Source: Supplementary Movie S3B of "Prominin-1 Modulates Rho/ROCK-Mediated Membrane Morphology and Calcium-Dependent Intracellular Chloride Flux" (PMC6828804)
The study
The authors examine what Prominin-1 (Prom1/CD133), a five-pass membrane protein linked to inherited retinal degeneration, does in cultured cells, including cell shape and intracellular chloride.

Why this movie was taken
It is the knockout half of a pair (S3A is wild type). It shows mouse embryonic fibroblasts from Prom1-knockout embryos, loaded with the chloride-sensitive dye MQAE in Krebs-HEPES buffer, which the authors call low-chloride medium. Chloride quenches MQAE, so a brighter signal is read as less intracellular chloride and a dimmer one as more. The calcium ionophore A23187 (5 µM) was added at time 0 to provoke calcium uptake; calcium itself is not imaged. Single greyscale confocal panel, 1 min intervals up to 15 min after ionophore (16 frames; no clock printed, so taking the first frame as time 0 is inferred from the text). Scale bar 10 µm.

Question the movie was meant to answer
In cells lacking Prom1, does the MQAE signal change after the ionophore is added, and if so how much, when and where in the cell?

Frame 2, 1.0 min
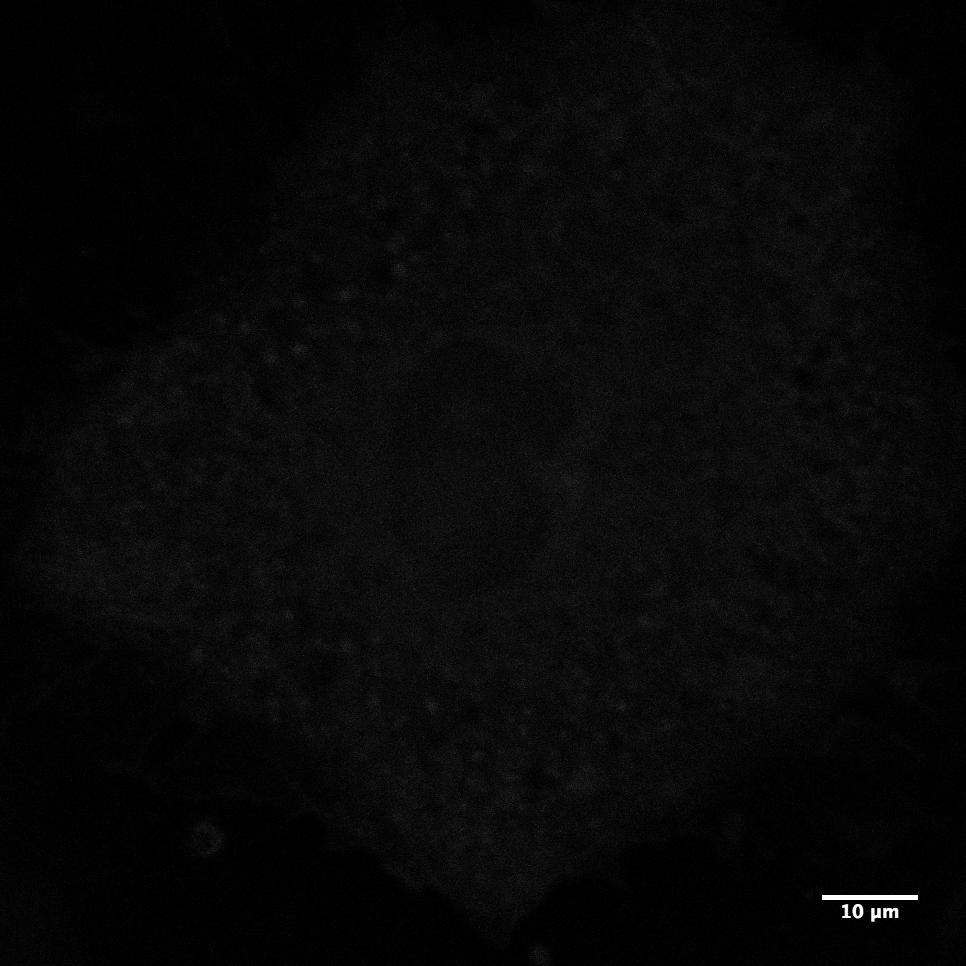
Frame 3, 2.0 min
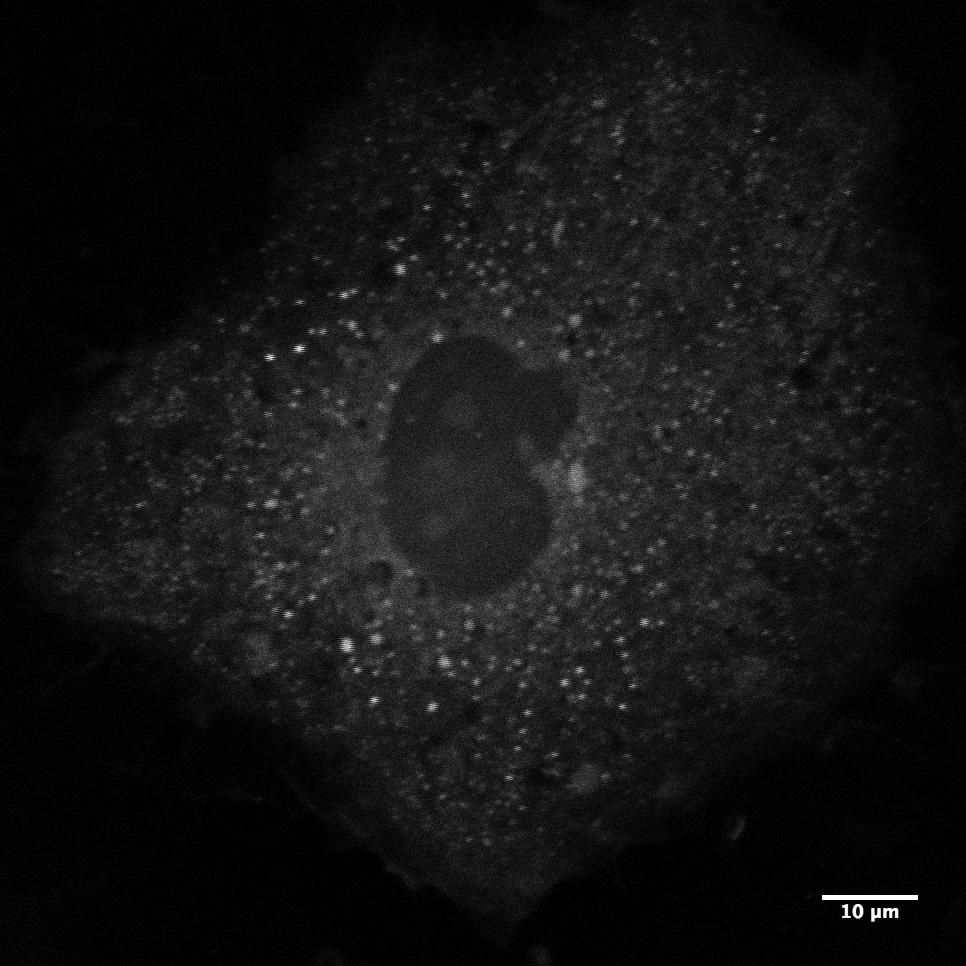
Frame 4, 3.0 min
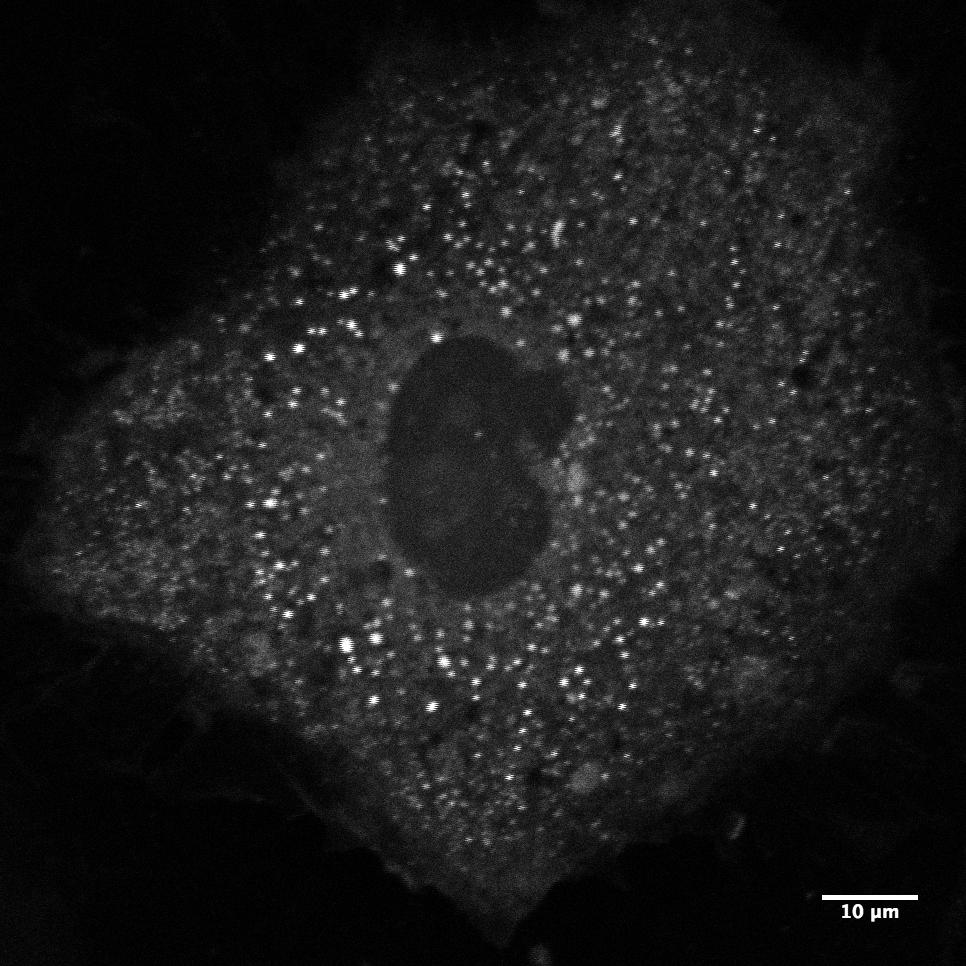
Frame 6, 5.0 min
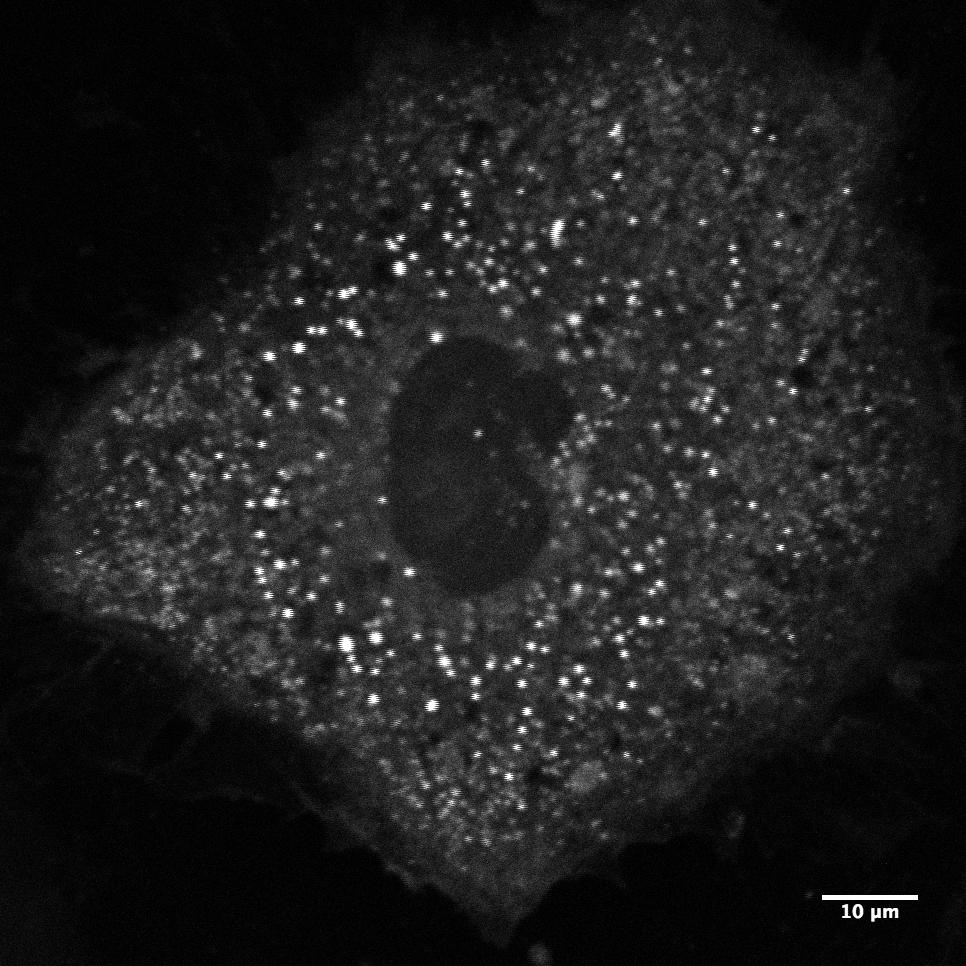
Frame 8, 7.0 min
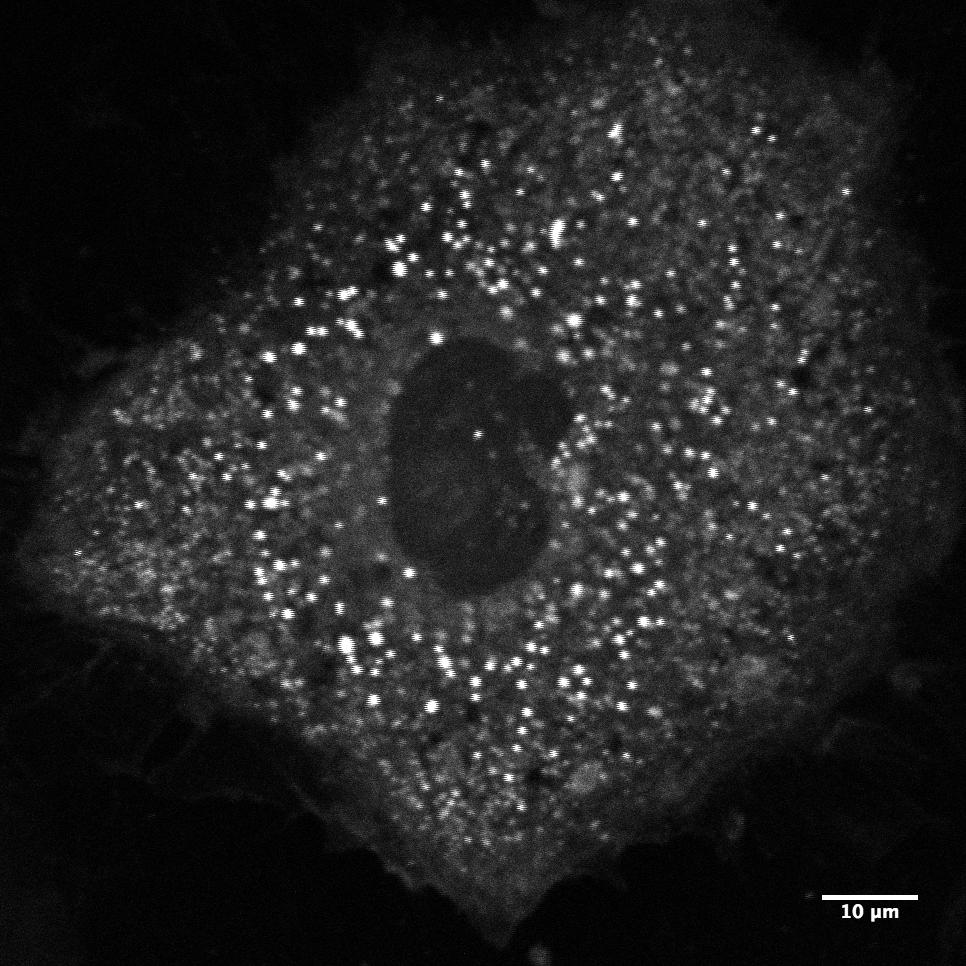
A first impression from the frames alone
Vesicles, not cytosol or nucleus, carry the sustained MQAE rise. Seen: almost no bright puncta stand out at 0 min. Hundreds emerge together by 2 min, about double by 3 min and build until 7 min, while nucleoplasm rises only briefly and slips back. Known: a cytosolic chloride loss should unquench cytosol and nucleus together, and lysosomes normally hold more chloride than cytosol, so they should start out quenched. Inference: A23187 may collapse vesicle proton gradients and draw out luminal chloride through ClC-type exchange. Dye trapping or the ionophore's own near-UV fluorescence could give the same picture. A whole-cell average would misreport this as a cytosolic response.

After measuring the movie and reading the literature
Dots, not the nucleus, brighten after ionophore
In one knockout cell, hundreds of cytoplasmic dots light up within two minutes of ionophore and the nucleus rises little, but the cytoplasm between the dots also triples; near-absence of dots at the start was seen in only 1 of 4 dye movies, and whether chloride causes any of it is untested.

The tests that would settle the cause (ionophore without dye, vehicle, an organelle marker, a z-stack, a ratiometric chloride probe) are absent, and the most striking part, dots emerging from almost none, occurs in 1 of 4 MQAE movies. What follows is a description of one knockout fibroblast.

A chloride dye free in the cytosol should brighten cytosol and nucleus alike when chloride leaves. Here no spots pass a fixed contrast threshold at 0 or 1 min; 262 do at 2 min, 617 at 3 min, 727 at 7 min. Later frames dimmed to match the first, with noise added, still show about 490-620 spots against 55. The nucleus peaks at 1.4 times its start at 2 min, is 1.2 times at 7 min and ends at baseline.

Two parts of the first reading need correcting. The cytoplasm between spots also rises 3.3-fold, and resolved spots hold about a third of the extranuclear increase. And spot sites are already faintly bright at 0 min, not visibly quenched.

Focus is unstable. The whole 1 min frame dims, the nucleus/cytoplasm ratio halves there before any spots brighten, and nucleoli fade later. But nucleoli and small dark holes are shared and sharp at 0 and 2 min, and a blur able to hide the spots would erase those holes. Focus contributes; it does not explain the first appearance.

Repeats are mixed. Wild-type, DMSO and Y-27632 cells all start with puncta. Spot numbers rise durably in 2 of 3, and the nucleus falls behind the cytoplasm in the same 2. The wild-type nucleus still rises 2.6-fold, so a diffuse response may exist there, though that movie also jumps abruptly at 7 min.

Vesicular chloride loss is possible but unsupported. Spot signal above its ring rises about 28-fold, against a 4- to 10-fold unquenching ceiling I calculate from lysosomal chloride and MQAE constants; but total spot signal rises only 7.2-fold, so this is not decisive. Ionophore fluorescence or dye gathering in organelles, with later swelling, fits somewhat better. Weak responses to the same ionophore in other conditions argue against ionophore fluorescence alone.

The paper prints the pattern in Fig. 5A but plots one intensity per cell and does not discuss it in passages searched; Supplementary Figs 6 and 7 do not separate compartments. Its 'low-chloride' buffer holds about 136 mM chloride. Nearest precedent opened: A23187 misleading a calcein assay. The value here is a caution about the assay, not a new chloride pathway.

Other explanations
1) A23187 collapses vesicle proton gradients and luminal chloride leaves by ClC exchange (first reader): ~10%. For: lysosomes are chloride-rich; spots are round and sub-micron; whole-spot rise of 7.2x is within the looser ceiling. Against: about two thirds of the rise is outside resolved spots; local spot excess exceeds both ceilings; sites not dark at start. No marker: lysosome identity untested.
2) Cytosolic chloride efflux, the authors' reading: ~12% as main cause in this cell. For: nucleus rises 1.4x at 2 min, wild-type S3A nucleus 2.6x. Against: nucleus back at baseline by 15 min while far cytoplasm is still 2.3x; the stated buffer has ~136 mM chloride (128 NaCl + 2.5 KCl + 2.7 CaCl2).
3) Focus or gain change: ~15% as main cause, a near-certain contributor. For: 1 min dip with ratio already 1.38; nucleolar fading; later dots inside the nuclear outline; S3A cytoplasm jumps 1.6x and its neighbour 2.7x in one minute at 7 min. Against: shared nucleoli and sharp holes at 0 and 2 min.
4) Calcium-driven organelle damage, e.g. swelling mitochondria concentrating dye: ~8% alone, compatible with the best explanation. For: growth and rings; A23187 swells isolated mitochondria. Against: no marker.
Something else: ~5%.

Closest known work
Nearest: PMC5487341 (opened): A23187 misleads the calcein/cobalt organelle assay by a direct chemical effect, and swells isolated mitochondria. Same: ionophore confounding a fluorescence readout. Differs: cardiomyocytes and isolated mitochondria, calcein, signal loss. Left as new: only the description of A23187-associated MQAE puncta in one cell, cause unknown. PMC10378694 (opened): MQAE traces with CLC7 knockdown/overexpression in low chloride; no A23187 puncta in passages read. PMC5526669 (opened): lysosomal chloride is high by a targeted ratiometric probe; supports the premise only. PMC4148895 (opened): MQAE constants differ between cuvette and cells. PMC11405016 (opened): Prom1/Ttyh1 membrane bending; no MQAE retest in passages read. Searches on A23187 fluorescence, 4-Br-A23187 and mitochondrial MQAE gave no title or opening describing this; open-access index only.

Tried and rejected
Rejected: brightness threshold as the cause (dim-and-add-noise control); lateral drift, duplicate frames; pure defocus between 0 and 2 min (blur and landmark tests); puncta as the majority of the rise; spot sites starting darker than surroundings; emergence as a repeatable event (0 of 3 other MQAE movies). Unresolved: focus/gain at 1 min and after 2 min. Not testable: S4 MQAE files (movie allowance used; the two opened show GFP), spot identity, A23187 without MQAE, vehicle. S3A is limited by saturation (24% of measured cytoplasm by 15 min).

